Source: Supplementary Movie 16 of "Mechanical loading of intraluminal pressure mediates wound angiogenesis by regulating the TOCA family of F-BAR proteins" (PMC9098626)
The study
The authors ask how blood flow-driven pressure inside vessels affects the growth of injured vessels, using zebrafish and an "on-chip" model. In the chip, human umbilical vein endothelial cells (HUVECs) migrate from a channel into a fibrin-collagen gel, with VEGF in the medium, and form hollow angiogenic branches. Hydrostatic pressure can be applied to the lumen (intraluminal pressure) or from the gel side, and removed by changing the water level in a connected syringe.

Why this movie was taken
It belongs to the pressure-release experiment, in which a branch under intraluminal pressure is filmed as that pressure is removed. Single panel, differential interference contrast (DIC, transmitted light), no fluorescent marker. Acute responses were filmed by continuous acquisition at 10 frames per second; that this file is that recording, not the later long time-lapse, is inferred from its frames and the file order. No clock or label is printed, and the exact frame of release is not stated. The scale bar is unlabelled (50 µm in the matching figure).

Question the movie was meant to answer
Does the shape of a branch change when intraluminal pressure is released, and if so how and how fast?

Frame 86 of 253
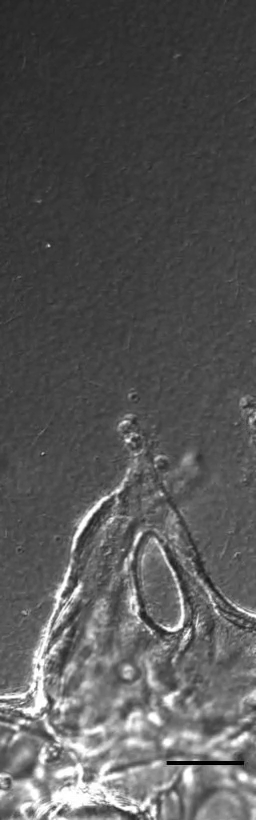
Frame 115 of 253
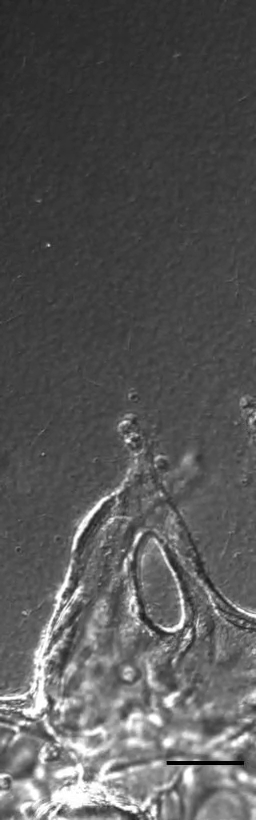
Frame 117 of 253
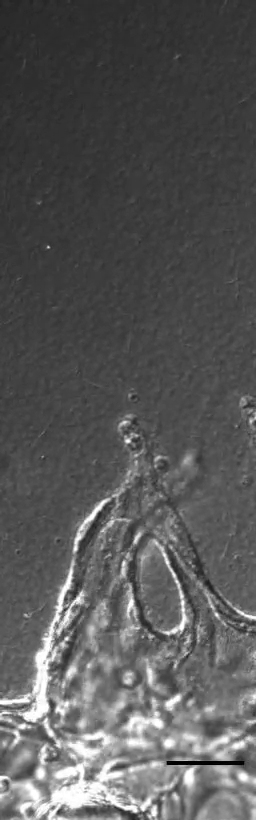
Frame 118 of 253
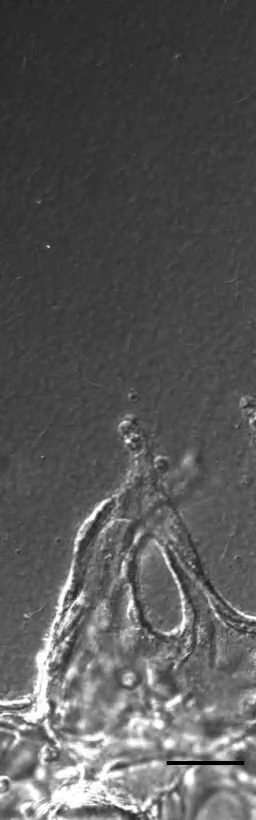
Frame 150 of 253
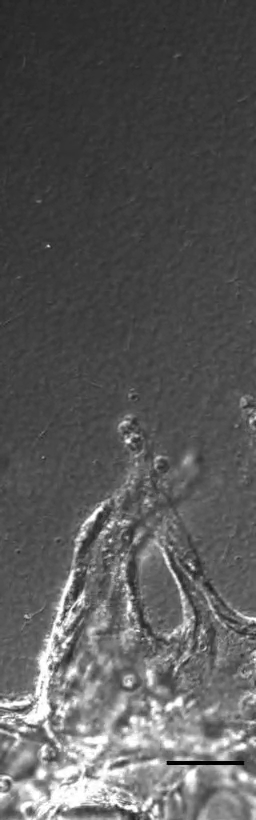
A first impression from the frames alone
The enclosed oval expands while the branch around it narrows, as a compressed gel pillar would. Seen: the oval's lower rim moves toward the channel and its side rim moves into the lumen, mostly after frame 115, while the flanks draw together. The notes estimate gains of about 3 to 5 µm in width and 5 µm in length. Inference: the oval is gel squeezed from all sides by lumen fluid, so it acts as an internal pressure gauge with the opposite sign to the outer wall. Pillars of matrix inside vessels are known from intussusceptive remodelling, so lumen pressure might affect whether such pillars persist or are thinned.

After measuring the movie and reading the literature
Enclosed island widens as depressurised vessel narrows
In one lab-grown vessel branch filmed while its internal pressure was being released, the branch narrowed by about 6 µm and, in the same instants, an enclosed island of what looks like gel widened by about 2 to 5 µm, as it might if fluid had been squeezing its sides.

What could not be tested comes first. There is one oval in one branch and one release; no matrix label, depth stack, pressure trace or repeat cycle; and no other movie opened (0 of 4) offers an independent repeat. What follows is about this oval only.

Seen: as the branch narrows by about 6 µm out of 100-105 µm, the oval inside it widens by 2.2-4.7 µm, and the distance between its upper and lower rims grows by 3.75 µm. It happens in steps near frames 85, 109 and 115-118, and at 3 of 3 the oval grows as the branch shrinks, with no measurable lag and correlation 0.85-0.92. A slower tail follows.

The first reader's lower-rim evidence is weak. Gel beside the branch slides 1.3-2.1 µm toward the channel, the upper rim moves 1.4 µm, and an object at the base moves as far as the lower rim. Widening is the sound part.

Fine texture inside spreads sideways too: 7-14% at the main step, 2-4% at the first small step, under 1% when quiet, with a synthetic stretch recovered correctly. The figure drops to 7-8% away from the rim, so the larger values are inflated. Lengthwise strain is inconsistent, even negative in the lower half, so squeezing from all sides is not shown. Texture also decorrelates more than in free gel, so a tilted wall or focus change remains possible, and thicker relaxed cells probably shift the rim.

Inferred: lumen fluid squeezed the island sideways and release let it spring back. Recoil of the endothelium around it should do the reverse. I put this at about 70%. It would be ordinary elasticity in a geometry the authors did not discuss. They report immediate shrinkage and print this branch, oval included, in Fig. 3j, without measuring the oval.

The link to pillar remodelling is weak. This is a mesh-sized island, not a pillar of a few µm. And Movie 17 counts against the idea that pressure thins it: over 55 h without pressure, the same oval went from roughly 64 to 39 µm long by eye, with rough contours agreeing in direction. Zebrafish meshes without heartbeat also shrink. The cause of that slow loss is untested.

Movies 14 and 15 show no enclosed oval; Movie 13's loops change focus. Labelled fibrin, a z-stack and repeated pressure cycles on several islands would settle it.

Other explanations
1. Tilted wall or focus shift without real strain (about 18%). For: rim contrast changes, interior texture decorrelates more than free gel, the whole field slides. Against: graded changes at three steps; smaller steps keep texture correlation at 0.96-0.98 with 2-4% transverse strain; nearby free gel shows little transverse strain. Not excluded without a stack.
2. Endothelial thickening shifting the rim edges (probably a contributor; about 7% as the sole cause). The paper's Fig. 3m-n concerns cell stretching under pressure; rims look thicker and granular after release. Fits the late tail, not the interior texture strain.
3. Passive pull toward the channel. Explains much of the lower-rim motion, since the base moves just as far. Stretch along the axis alone should not widen the oval (inference).
4. Oval is fluid lumen (about 5%). Against: fixed texture correlates at 0.98-0.99 over a quiet interval; a connected lumen should shrink on release (inference).
5. Drift, splice or compression: rejected. Top-field shift is 0.35 px or less; the 250-251 jump lies outside the interval.

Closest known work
Nearest paper opened: PMC10706262 (passages), zebrafish caudal vein plexus pillars and meshes. Same: tissue islands enclosed by vessel; at about 28 x 60 µm this oval matches its 'mesh' class (over 4 µm), not its pillars. In silent-heart embryos all meshes and pillars shrank over time, a parallel to Movie 17. Differs: developmental hours, living tissue, flow and pressure both absent, no acute response. It also describes a connecting lumen closing as if the pressure holding it had gone, which is the lumen side of the same event.
PMC9098626 (source, opened): branch shrinkage on release only.
PMC6026200, PMC8175082, PMC8669669, PMC8019357 (not opened; search results only): pillars, tissue islands, or stretched microvessels.
Left as new: one measured case of acute widening of an enclosed island, opposite in sign to the outer wall. 9 searches of openly licensed titles and abstracts found no such measurement; older vessel-mechanics papers may lie outside that reach.

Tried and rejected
Threshold areas: depend on threshold, single-angle jumps, unreliable after frame 130. Dynamic-programming contours: good to frame 118, then wrong edge; clip the oval in early Movie 17, so 1174 to 417 µm² there is a rough trend only. Block flow: too noisy inside the oval. Affine fits near the rim: biased by rim halo, eroded masks preferred. Shrink-on-loading test in Movie 13: focal plane changes, abandoned. Lengthwise interior strain: tried, no consistent answer.

